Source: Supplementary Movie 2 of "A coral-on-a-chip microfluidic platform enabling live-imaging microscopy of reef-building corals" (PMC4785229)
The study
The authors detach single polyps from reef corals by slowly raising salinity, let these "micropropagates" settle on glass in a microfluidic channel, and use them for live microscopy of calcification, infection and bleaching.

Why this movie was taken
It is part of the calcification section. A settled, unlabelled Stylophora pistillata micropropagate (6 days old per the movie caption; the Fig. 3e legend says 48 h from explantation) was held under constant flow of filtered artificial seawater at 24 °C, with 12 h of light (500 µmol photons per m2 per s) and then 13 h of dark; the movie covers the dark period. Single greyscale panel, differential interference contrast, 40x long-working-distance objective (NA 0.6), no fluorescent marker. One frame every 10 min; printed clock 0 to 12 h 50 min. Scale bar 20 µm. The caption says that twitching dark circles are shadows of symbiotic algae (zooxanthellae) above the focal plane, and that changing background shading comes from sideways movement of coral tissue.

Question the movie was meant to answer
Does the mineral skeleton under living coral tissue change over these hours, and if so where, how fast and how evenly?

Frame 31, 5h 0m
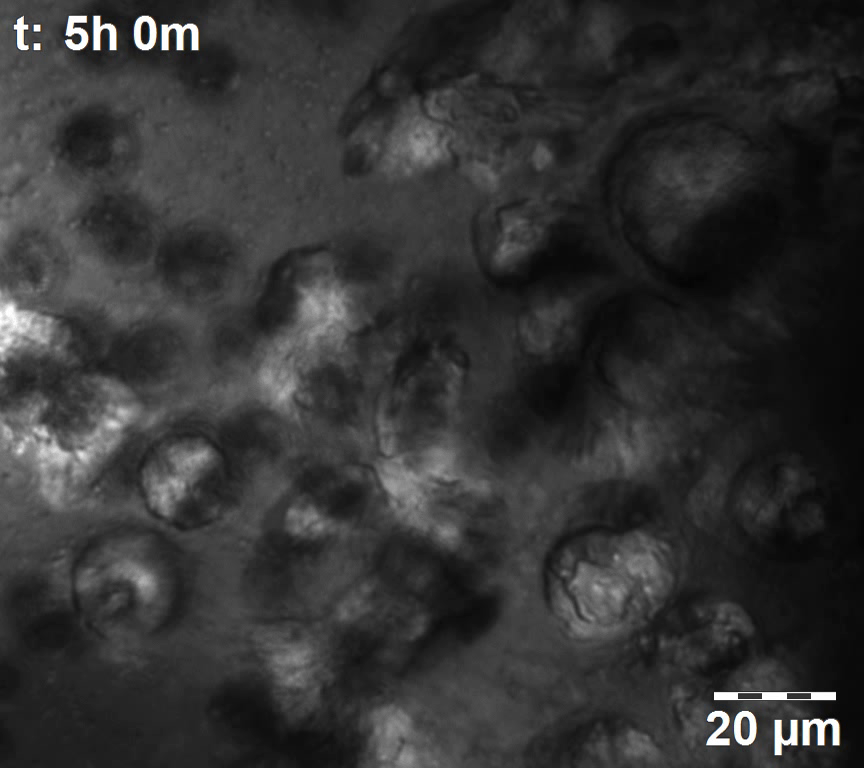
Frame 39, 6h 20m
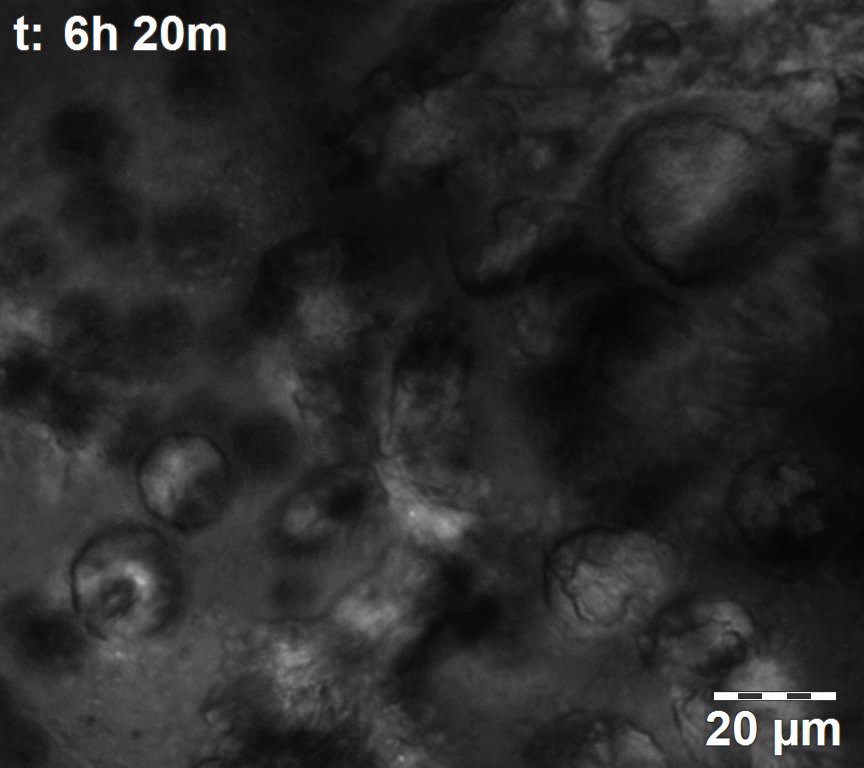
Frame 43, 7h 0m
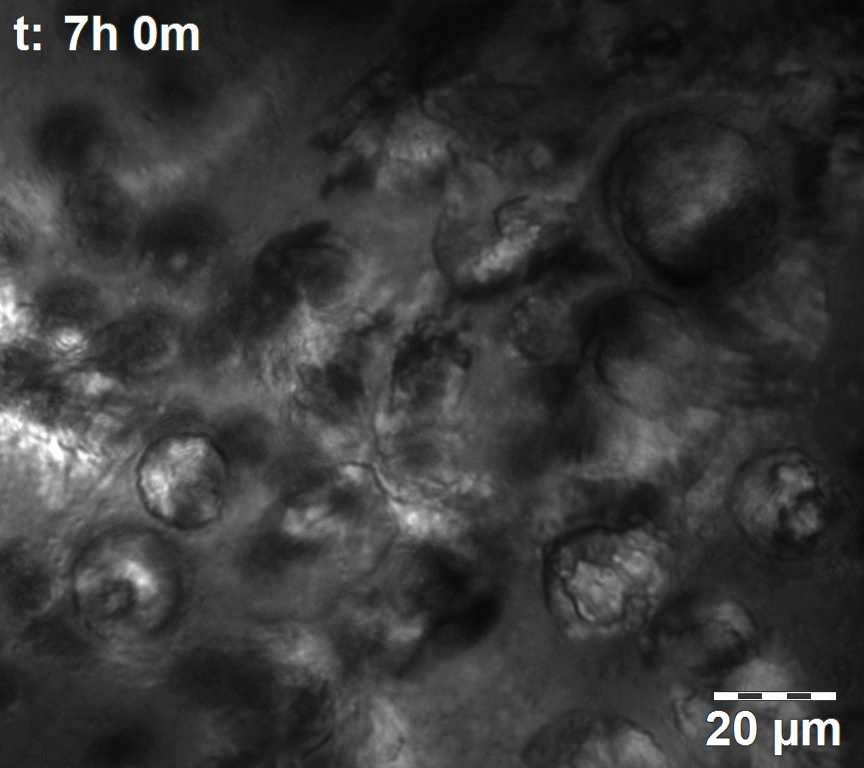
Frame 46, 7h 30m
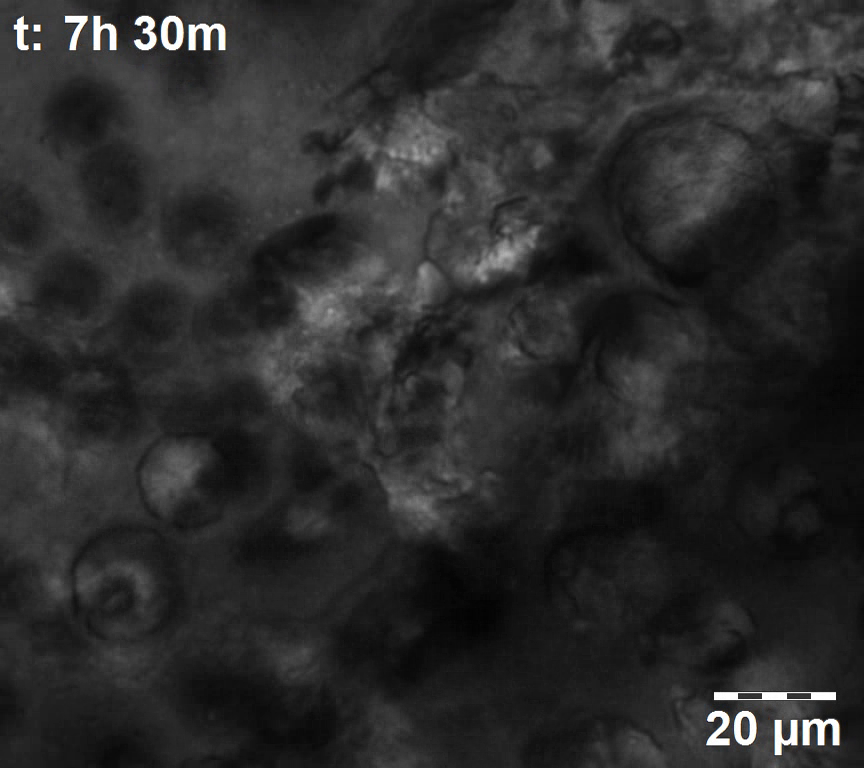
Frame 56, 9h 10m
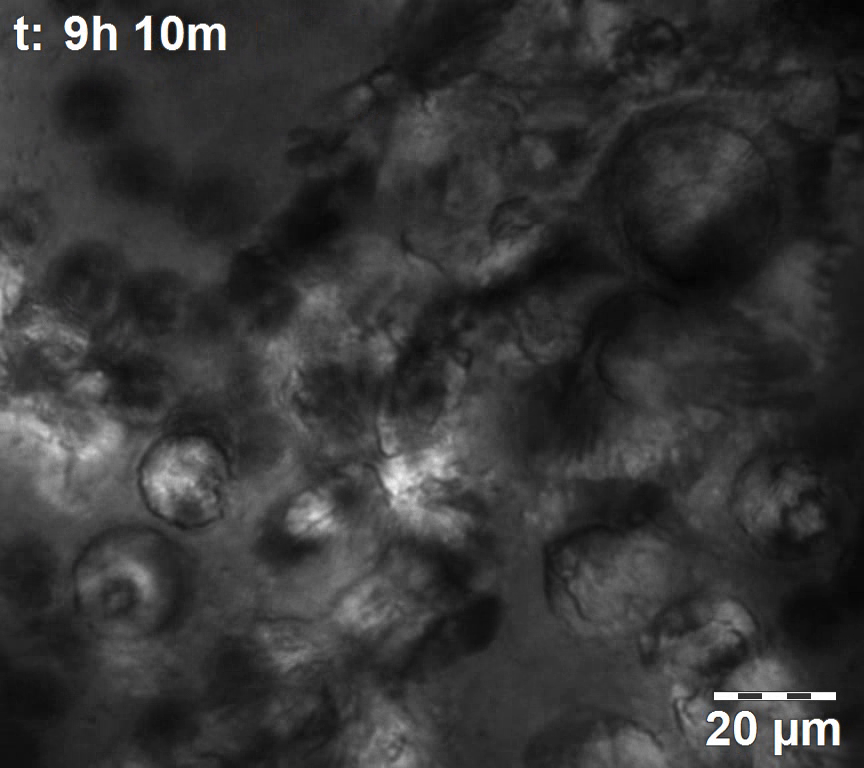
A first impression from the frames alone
Fronts keep a near-constant pace, then stop when they reach neighbouring mineral. Frames and earlier measurements: the young deposit holds about 3 µm per hour for hours and nearly stops at about 8h 40m. The bundle stops near 4h 30m and the aggregate's end near 8h 20m, each on contact, while open faces continue to 12h 50m. Inference: contact either removes space or closes off the calcifying fluid. A uniform decline of night-time supply would slow all faces gradually. A moving active zone of cells remains possible.

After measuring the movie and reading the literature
Coral mineral edge stops partly on contact
Under living coral tissue in the dark, the edge of one young mineral deposit advanced at a steady 3 micrometres per hour; half of the edge measured stopped where a neighbouring crystal met it, while the other half stopped beside a small pocket with no mineral visibly touching it.

When a young coral builds its base on glass, separate mineral deposits spread and join into a sheet. The first reader proposed that three fronts kept pace and stopped on meeting neighbours. The strict test, an independent contact time with depth, could not be run: the movie is one plane and attempts to time the neighbour's arrival numerically failed. Contact was therefore read by eye.

One front supports the claim in part. After drift correction, the edge of the young deposit beside the largest sphere advances at about 3.1 µm/h. Of 12 rays across it, 10 were usable, and in all 10 a steady run with a sharp stop scored better than gradual slowing. On five, the stops run in order from 6.83 to 7.67 h, and a crystal tip from the central aggregate lies at each stop point at about that time while the free edge beside it keeps moving. This is what ordinary impingement would look like.

The other five stop together at 8.67-9.0 h. The neighbour touches only their lower end; straight ahead, the aggregate's bright front is some 2-3 µm short and also nearly still, and a smooth grey pocket remains. Its texture was close to that of open glass when the edge stopped and became more stable only later. Either thin mineral is hidden there, or growth was cut off before the space was filled. The texture measure cannot decide, being low even behind the aggregate front.

The other two fronts do not add support. The bundle's partner edge slows from about 3 to 1.2 µm/h before closure, and a grey strip persists. The aggregate's contact at 8h20 was not confirmed. A small deposit's edge stalled with about 8 µm ahead, and some spheres did not grow in 13 h beside glass, though upper-left faces continued late. So contact may stop an edge, but edges also stop without it, and what decides is untested.

A uniform night-time decline is unlikely: newly covered area fell from 649 to 272 µm2 per hour, but this front kept its speed until local stops spread over two hours.

The source paper already reports bursts above 2 µm/h, pauses and unevenness, without contact; its Figure 3e has three time points. Nearest elsewhere, live Acropora polyps show some crystals ceasing growth, unexplained; Stylophora crystals are known to join into a sheet, and coral crystals to stop on running into each other. What is left is timing along one edge in one movie. Depth stacks and a fluid dye over several closing gaps would decide.

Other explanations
1. Closed-off or depleted fluid in a shrinking pocket: about 35% for the second half of the edge. For: tip stops at 8.67-9.0 h, aggregate front about still, pocket glass-like then slowly changing. Against: no fluid marker; grey could be thin mineral.
2. Moving patch of active cells or fluid: about 35% for the second half; likely (about 60%) for the stalled small deposit and still spheres. For: stops with glass ahead. Against: nothing direct; cells not visible.
3. Hidden contact (thin mineral or another depth): about 30% for the second half. For: texture above glass level by 8.8-9.7 h; lower end touched. Against: stability then was only 0.18.
4. Uniform night-time decline: about 10%. For: newly covered area fell from 649 to 272 µm2 per hour (hours 1 to 10). Against: speed near 3.1 µm/h until stops spread over about 2 h; upper-left faces continued. Loss of free perimeter may explain the fall (inference).
5. Frozen relief line mistaken for the front: real for interior lines and probably the small deposit; about 10% for the first half.
6. Drift or lighting: rejected; drift removed, and flicker does not move edges.

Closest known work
Nearest: PMC5627507 (opened), live calcein imaging of Acropora digitifera polyps: crystal tips extend into fluid pockets, fluid areas are replaced by crystal, some crystals grow continuously and others cease, unexplained. Same: uneven growth and stopping under live tissue. Differs: no contact timing in passages read; other species.
PMC3103511 (opened): Stylophora pistillata on glass; isolated crystals joined into a continuous sheet; growth at edges of fluid spaces. Same system and outcome; no closing-gap timing in passages read.
PMC8317440 (opened): states that coral crystals oriented tangentially 'run into each other and stop growing'. Same principle, sub-micron scale, not live.
PMC4785229 (source, opened): uneven, intermittent growth without the contact link.
PMC8295350, PMC9824753 (search results only): background.
Left as new: only the timing, along one edge in one movie.

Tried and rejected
My first draft said that the whole edge stopped on contact; the added ray test and wider views showed this for 5 of 10 rays only, so the claim was narrowed. Free ridge tracking locked onto frozen lines. Half-rise times of opposing mineral gave no usable contact time, so an independent numerical contact time is lacking. Sphere ring fits were unreliable, replaced by kymographs, where the (122,645) and (787,560) spheres were unclear. The last hour of the area curve rises falsely from the arrival criterion. Texture stability is low (0.23-0.41) even behind the aggregate's bright front, so it cannot prove absence of mineral in the pocket.

